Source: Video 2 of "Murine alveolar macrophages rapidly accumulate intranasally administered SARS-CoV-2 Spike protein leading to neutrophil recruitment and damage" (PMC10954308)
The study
The authors give mice recombinant SARS-CoV-2 Spike protein by several routes, and use imaging and flow cytometry to ask which cells take it up and how immune cells respond.

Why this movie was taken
The exteriorized cremaster muscle of a living, anaesthetised mouse is a standard place to film neutrophils at an inflammatory site. Two sequences play one after the other: first a mouse given an intrascrotal injection of IL-1β (an inflammatory signal that recruits neutrophils), then one given IL-1β plus 5 µg Spike protein. Imaging was about 20 h after injection by the caption (24 h on the frame labels). Injected fluorescent antibodies mark neutrophils (Gr1, green), platelets (GP1bβ, red) and blood vessel endothelium (CD31, blue). Confocal volume renderings, about one frame per 30 s, 20 min per sequence; the clock (h:min:s) appears to restart for the second. A scale bar is printed in the frames; its value is hard to read.

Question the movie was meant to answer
How do neutrophils look and behave in and around the vessels after IL-1β with or without Spike protein?

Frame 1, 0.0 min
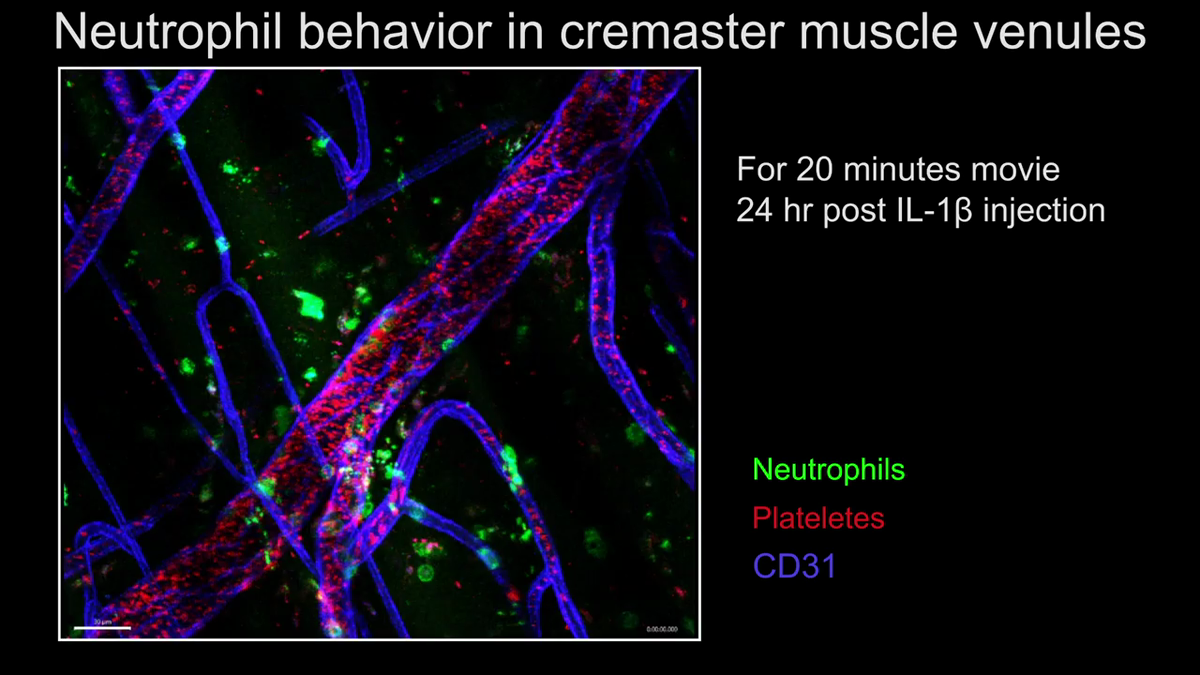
The cremaster's small vessels are carrying blood through tissue that IL-1β inflamed about a day earlier, and Gr1-labelled cells now sit both at the vessels and outside them. CD31 outlines a broad venule joined by smaller vessels, with thin capillaries running through the muscle. In other work, IL-1β makes venular endothelium display selectins, ICAM-1 and chemokines, so neutrophils roll, arrest, crawl and cross the wall, mostly in venules.

Many Gr1-positive cells lie in the interstitium between vessels, which suggests recruitment is well advanced, although the crossing itself is not seen here. Others overlap the venule wall or fill short stretches of capillary, where a neutrophil must squeeze to fit. Most are rounded or irregular; small Gr1-positive specks could be fragments of dying cells or shed membrane, and the large angular body is probably not a single healthy neutrophil. Gr1 antibodies can also bind some monocytes.

Platelets fill the venule as separate specks rather than a solid plug, so the lumen is probably open. Near the venular junction, platelet and Gr1 signals overlap, possibly as neutrophil-platelet contacts, though depth projection could superimpose them.

This IL-1β-only mouse is the comparison for asking whether added Spike changes neutrophil shape, movement or platelet association. One frame cannot yet show motility.

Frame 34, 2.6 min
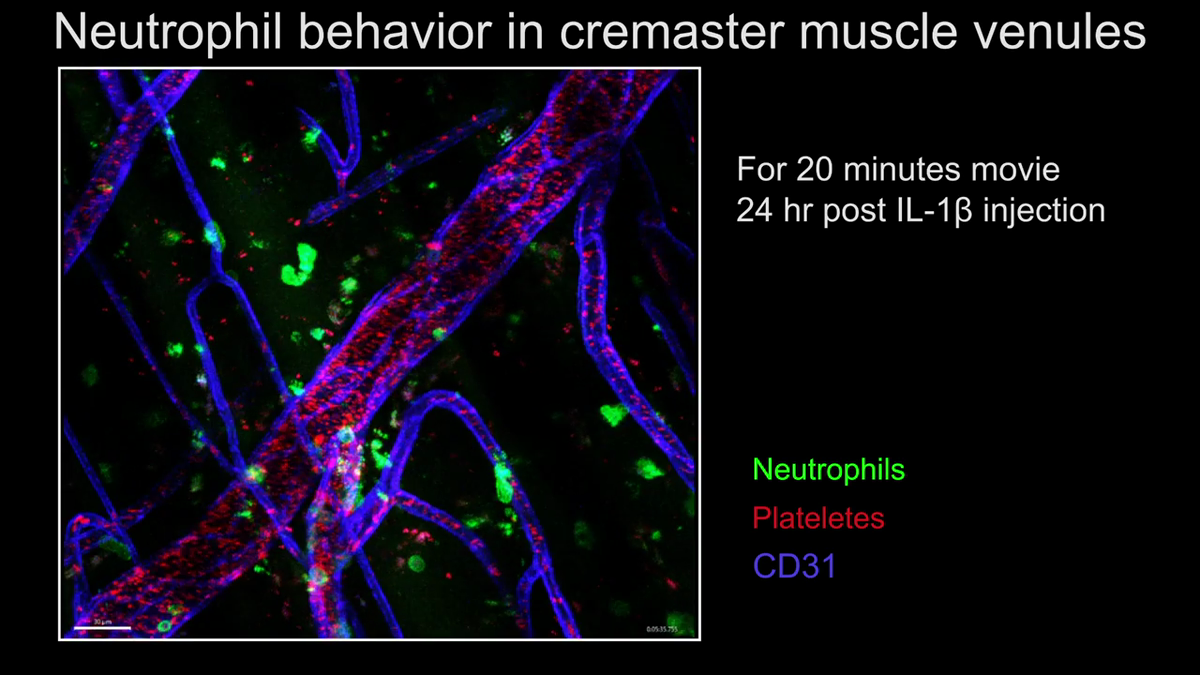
Live Gr1-positive cells are now visibly migrating, and some are pulling away from vessel walls, so IL-1β has left an active inflammatory site. In the side branch of the curved vessel, an elongated neutrophil fills the lumen with platelets bunched behind it. It advances nearly 40 µm in the first minute of the printed clock, faster than crawling, slows near the branch mouth and is gone by 2.5 minutes; platelets then stream through in file. This fits a squeezed neutrophil briefly obstructing a capillary and then being released.

Beside the right-hand small vessel, two more cells emerge in turn from its outline. The first stays tethered to the wall by a thin tail before coming free, like the last step of extravasation, though a cell sliding off the outer surface could look the same in projection. It then loops back toward the wall.

The large angular body stretches into lobed and curved forms, so it is probably one living cell or two in contact. On the outer limb of the curved vessel, a cell works slowly along the wall, fitting integrin-dependent crawling. At the venular junction, a rounded cell holds its place among platelets, suggesting firm arrest, while platelets elsewhere keep rearranging.

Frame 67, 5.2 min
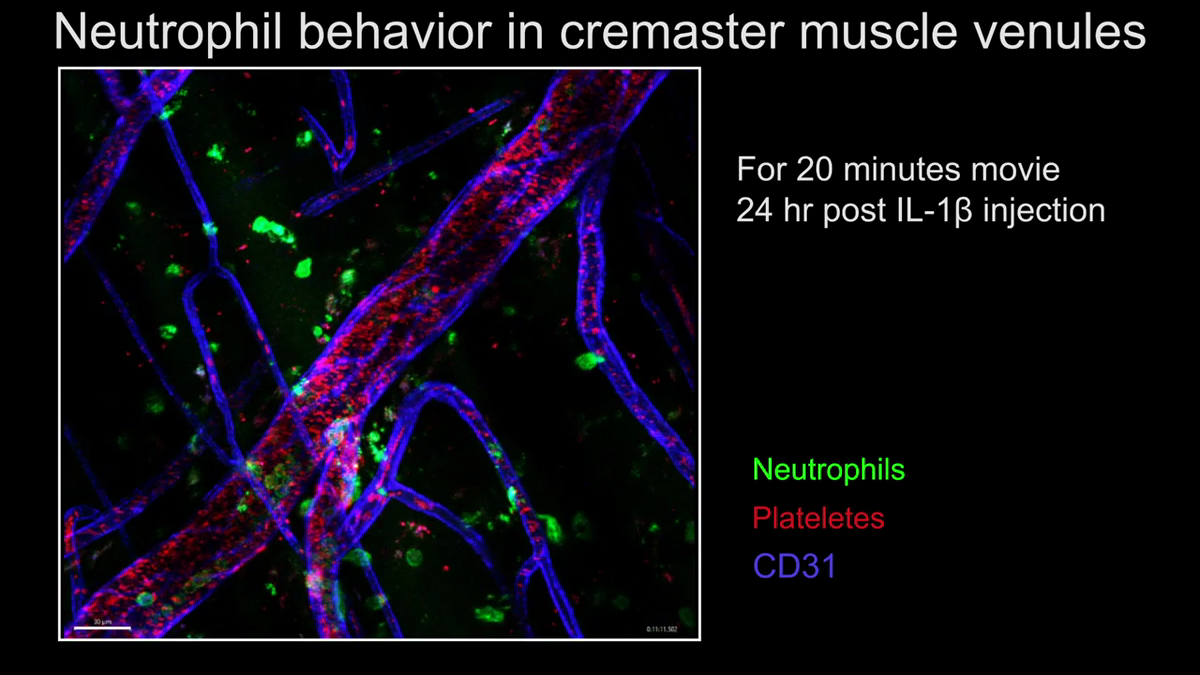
IL-1β-recruited Gr1-positive cells now dispersing into the tissue show that rolling, vessel exit and interstitial migration run together. In two separate frames, rows of faint Gr1-positive rings run along the venule and are gone in the next. Each row is probably one rolling neutrophil caught repeatedly as the optical slices were scanned; the longer spans roughly 110 µm, so that cell would have moved at least about 4 µm/s. In other work, selectins mediate such rolling. At the venular junction, Gr1 signal persists among platelets, supporting continued arrest.

The large interstitial body pinches apart into two: one rounds up, while the other stretches, trails a narrow tail and moves away. It was therefore probably two neutrophils in contact.

The cell on the outer limb of the curved vessel pushes its body outward, stays joined to the wall by a narrow neck, then ends free in the interstitium, leaving Gr1-positive material behind. This fits late extravasation, with a slow rear detachment that in other work can shed membrane, though the cell may already have been outside the endothelium.

At the right-hand vessel, the returning cell passes across it to the far side and then back, trailing a tail. Passing freely either way suggests crawling around the outside rather than re-entry.

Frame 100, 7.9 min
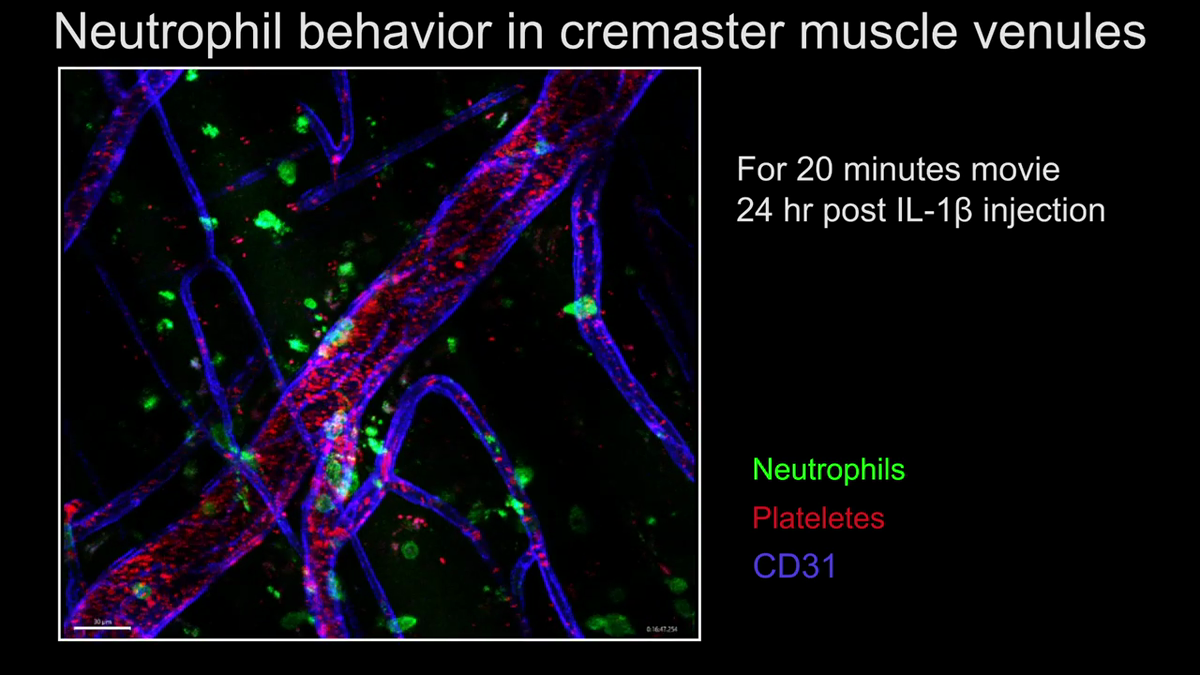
IL-1β-recruited Gr1-positive cells keep arriving along the venule wall while those outside explore the tissue. Over about 5.6 minutes on the printed clock, faint Gr1 signal in the venule gives way to bright, elongated signal at its upper-left wall, which persists over several frames. This fits integrin-mediated arrest and spreading. A further row of Gr1-positive rings, seen in one frame across the lumen, fits another rolling neutrophil passing through during a scan. Just outside the wall, another cell stretches along the vessel, then compacts; I cannot see it cross.

More rounded cells gather at the venular junction among platelets. Free platelet specks elsewhere argue against a blocking clot.

In the interstitium, one cell of the separated pair passes its partner and migrates away at roughly 9 µm/min. Its partner stretches a beaded tail, then compacts, as if the rear finally contracted or broke off.

The cell at the right-hand vessel frees its tail from the wall, leaving Gr1-positive specks there, loops through the interstitium and returns farther up. This favours perivascular patrolling, probably guided by local chemokine or matrix cues.

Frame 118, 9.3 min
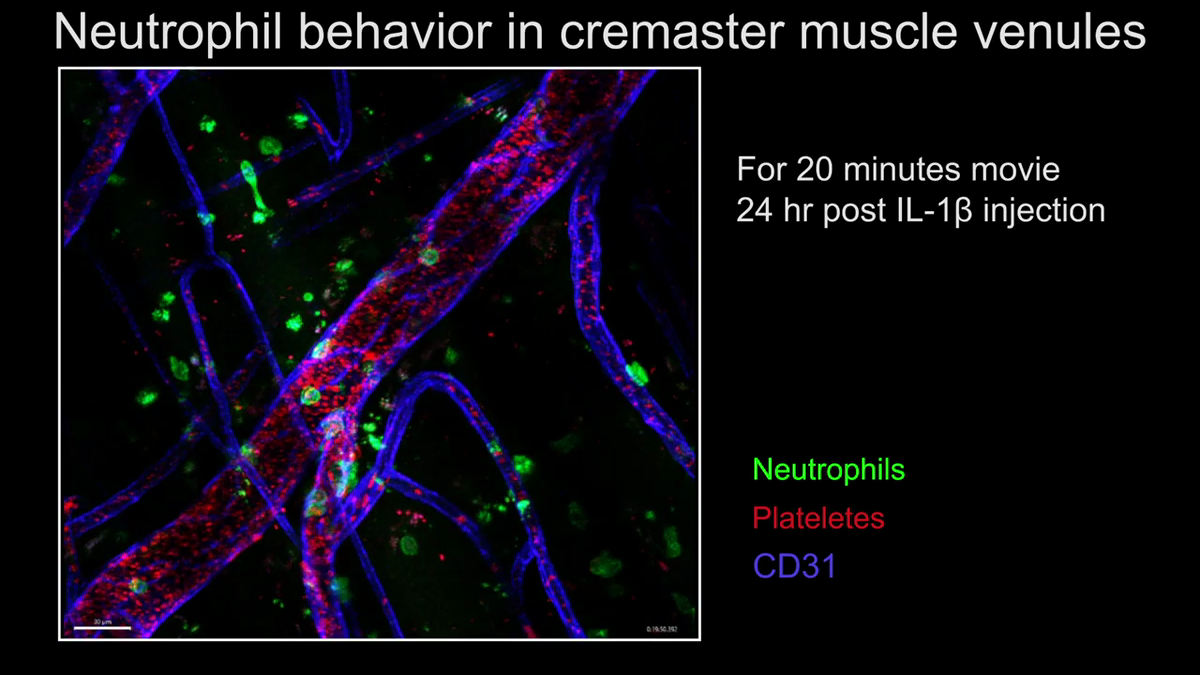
IL-1β-inflamed venular endothelium is still slowing neutrophils from the blood, so rolling, arrest and crawling coexist as this sequence closes. Over about three minutes on the printed clock, rounded Gr1-positive cells appear inside the venule. One holds its place across two successive frames, fitting arrest or very slow rolling, whereas others appear only briefly. Another row of Gr1-positive rings, bright and closely spaced, again fits one rolling cell sampled as it passed rather than a chain of cells. The cell at the upper-left wall stays attached and shifts slightly along it, consistent with crawling.

The neutrophil at the right-hand vessel passes across it to the far side, then travels down along it at roughly 17 µm/min. That is crawling speed, far below blood flow, and its free emergence on either side favours the outer surface, though depth remains unresolved.

In the interstitium, the compacted partner stretches into a dumbbell with a narrow waist, probably one cell whose front advances before its rear releases. Cells persist at the venular junction among platelets.

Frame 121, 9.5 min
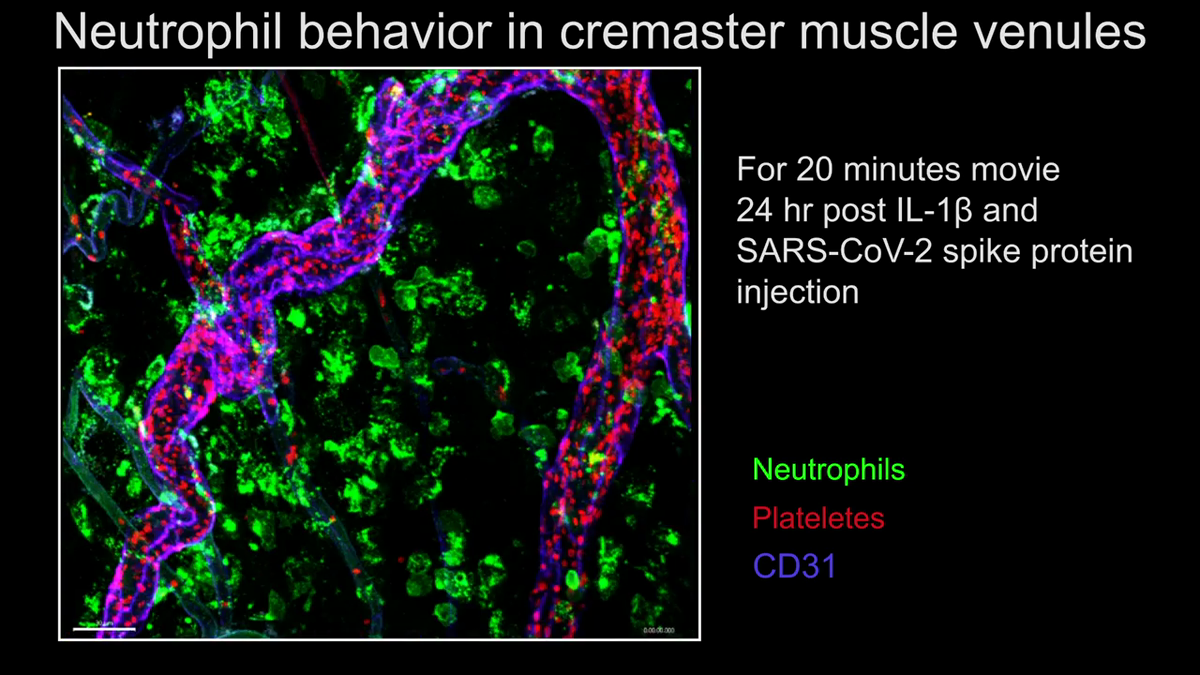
With Spike added to IL-1β, this second mouse's muscle holds far more Gr1-positive material outside the vessels. The clock has restarted, so this is a different animal and field, not a change over time. Some neutrophils remain whole, as smooth, rounded or lobed bodies, but much of the Gr1 signal is ragged clumps and fine granules, densest beside the tortuous venule and at its branch point. The specks were sparse in the IL-1β-only mouse.

This probably reflects heavier recruitment together with neutrophil breakdown: membrane shedding, apoptosis, lysis or NET release. Granule-filled outlines could also be macrophages that have engulfed debris. Without a DNA or death marker these cannot be separated, and one field cannot prove that Spike is the cause.

Platelets are still discrete within the lumens, arguing against an occluding clot. The tortuous venule's wall looks rich in platelet signal, but for equal CD31 brightness it carries little or no more than the straighter venule's wall, so channel overlap or display is likelier than a platelet coat. A single frame cannot show whether these neutrophils still migrate.

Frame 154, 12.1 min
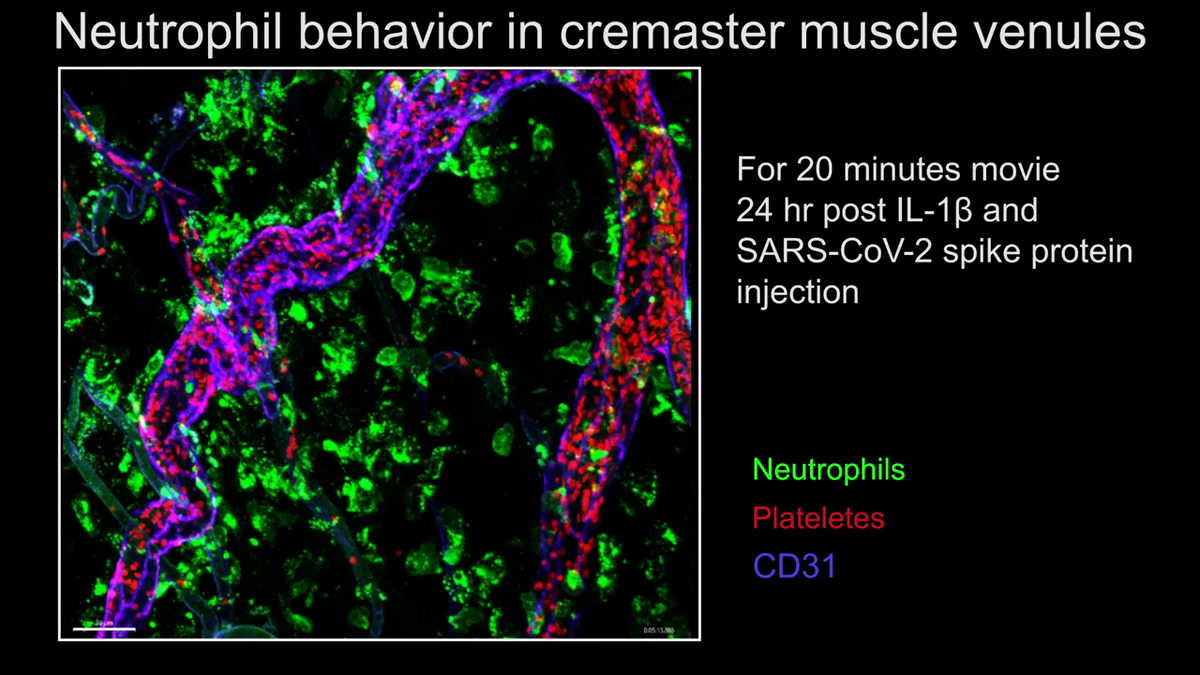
Intact neutrophils in the Spike-treated tissue still migrate, while the fragmented Gr1-positive material beside them stays put. Over about five minutes on the printed clock, a Gr1-positive group outside the straighter venule reshapes and sends a protrusion away from the wall. A compact cell then separates into the interstitium, leaving Gr1 signal near the vessel. This fits actin-driven protrusion followed by rear release, although these cells were already outside at the start, so no crossing is shown. Another smooth cell pulls clear of a clump but travels little.

The granule-filled outlines, by contrast, keep their positions and speckled pattern. That favours dead neutrophils or macrophages holding debris over crawling neutrophils. No cell is clearly seen breaking up, so most fragmentation probably happened earlier.

Platelets rearrange in the venules and appear briefly in capillaries, indicating continued flow. In the straighter venule, Gr1 signal keeps recurring among platelets in its upper stretch, possibly from adherent neutrophils contacting platelets, though projection could overlay them.

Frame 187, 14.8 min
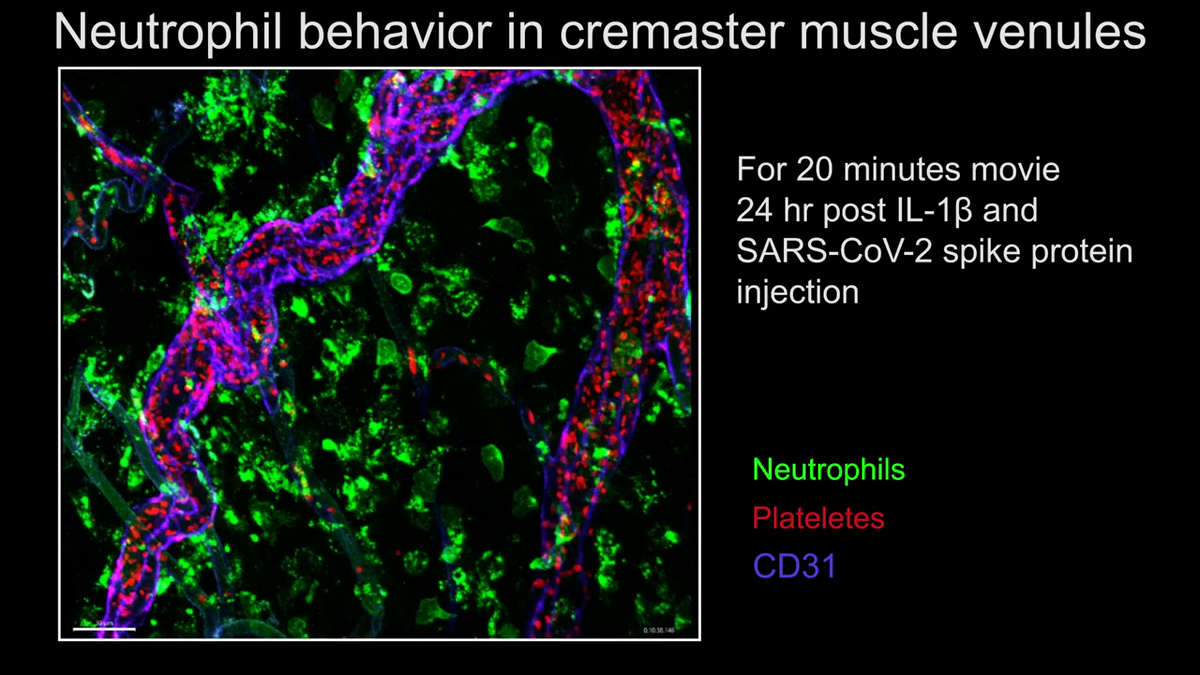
Intact neutrophils in the Spike-treated tissue are now leaving the straighter venule's side and crawling well away, so both the wall and the interstitium remain permissive. Along its lower stretch, one Gr1-positive cell first overlies the venule, then straddles its edge and ends outside over roughly three minutes, its Gr1-bright rear at the wall until last. Another peels off lower down, drawing out a bright tapered rear. Both fit the end of diapedesis, although cells sliding off the venule's outer surface could look the same in projection.

Farther up, the cell outside this venule travels to a rounded Gr1-positive cell and touches it, at roughly 8 µm/min. Another leaves the granular clumps, advances between the venules and turns. Both become blunt in front and tapered behind, fitting actin-driven protrusion with a myosin-contracted uropod. Their speed resembles the migrating cell in the IL-1β-only mouse, though few cells are comparable.

The granule-filled outlines still do not move, strengthening the split between motile cells and debris or debris-laden macrophages.

A dim Gr1-positive body keeps its place over the straighter venule near the lower branch, with changing platelets visible through its outline. It is probably a neutrophil flattened on the wall, but which side is unclear. Platelets still pass through the capillary.

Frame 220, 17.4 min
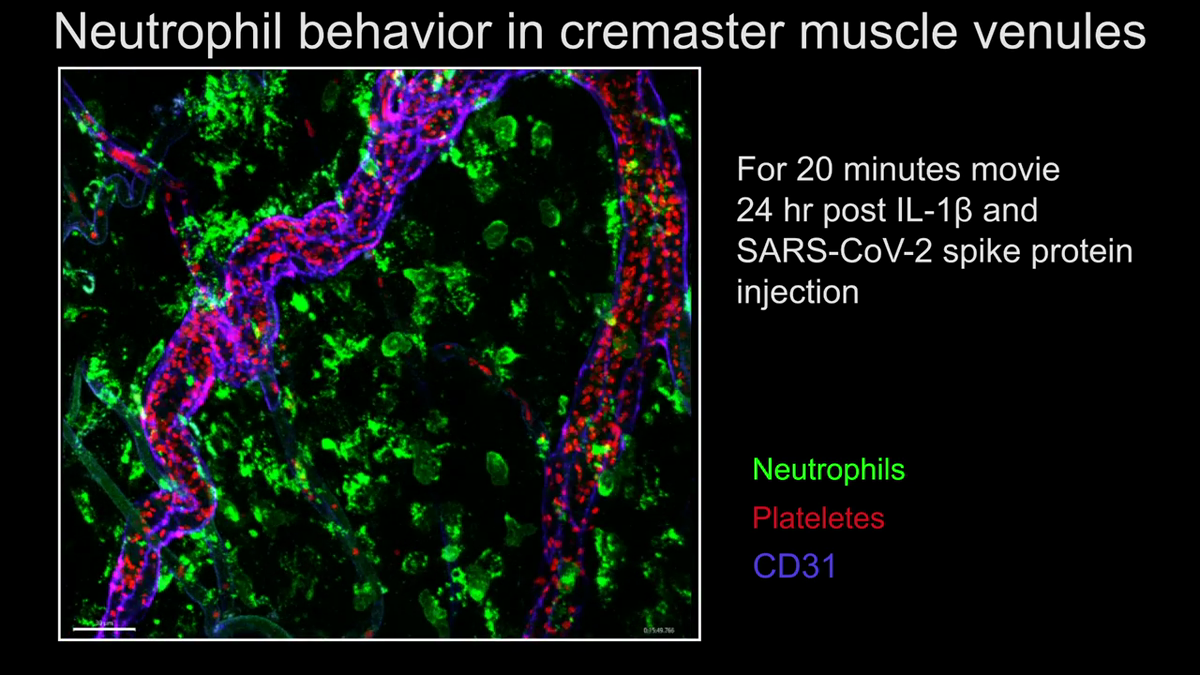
Neutrophils in the Spike-treated tissue are still dispersing from the vessels, and the clearest wall passage yet occurs. Two dim Gr1-positive bodies lie over the straighter venule near its lower branch among changing platelets. The upper one stretches to the wall, and over about 1.5 minutes its dim front spreads outside while its Gr1-bright rear stays at the wall, with a narrow waist between. This is the shape of a neutrophil in diapedesis, uropod last, though a cell curling off the venule's outer surface is not excluded. The lower body keeps its place, fitting firm attachment.

Higher up, a cell beside this venule leaves its wall and crosses the interstitium at roughly 8 µm/min. The cell that touched a rounded neighbour has separated and curved past it, so they neither fused nor stayed clustered. Nearer the tortuous venule, a smooth, rounded cell spreads and moves into a neighbouring clump, so a round shape need not mean a dying cell. Another slowly pulls in its tapered rear, fitting myosin-driven retraction.

The granule-filled outlines remain fixed, still favouring debris or debris-laden macrophages. Platelets bunch for several frames in a small side vessel, possibly in slowed flow or a small aggregate, but keep rearranging in the main venules.

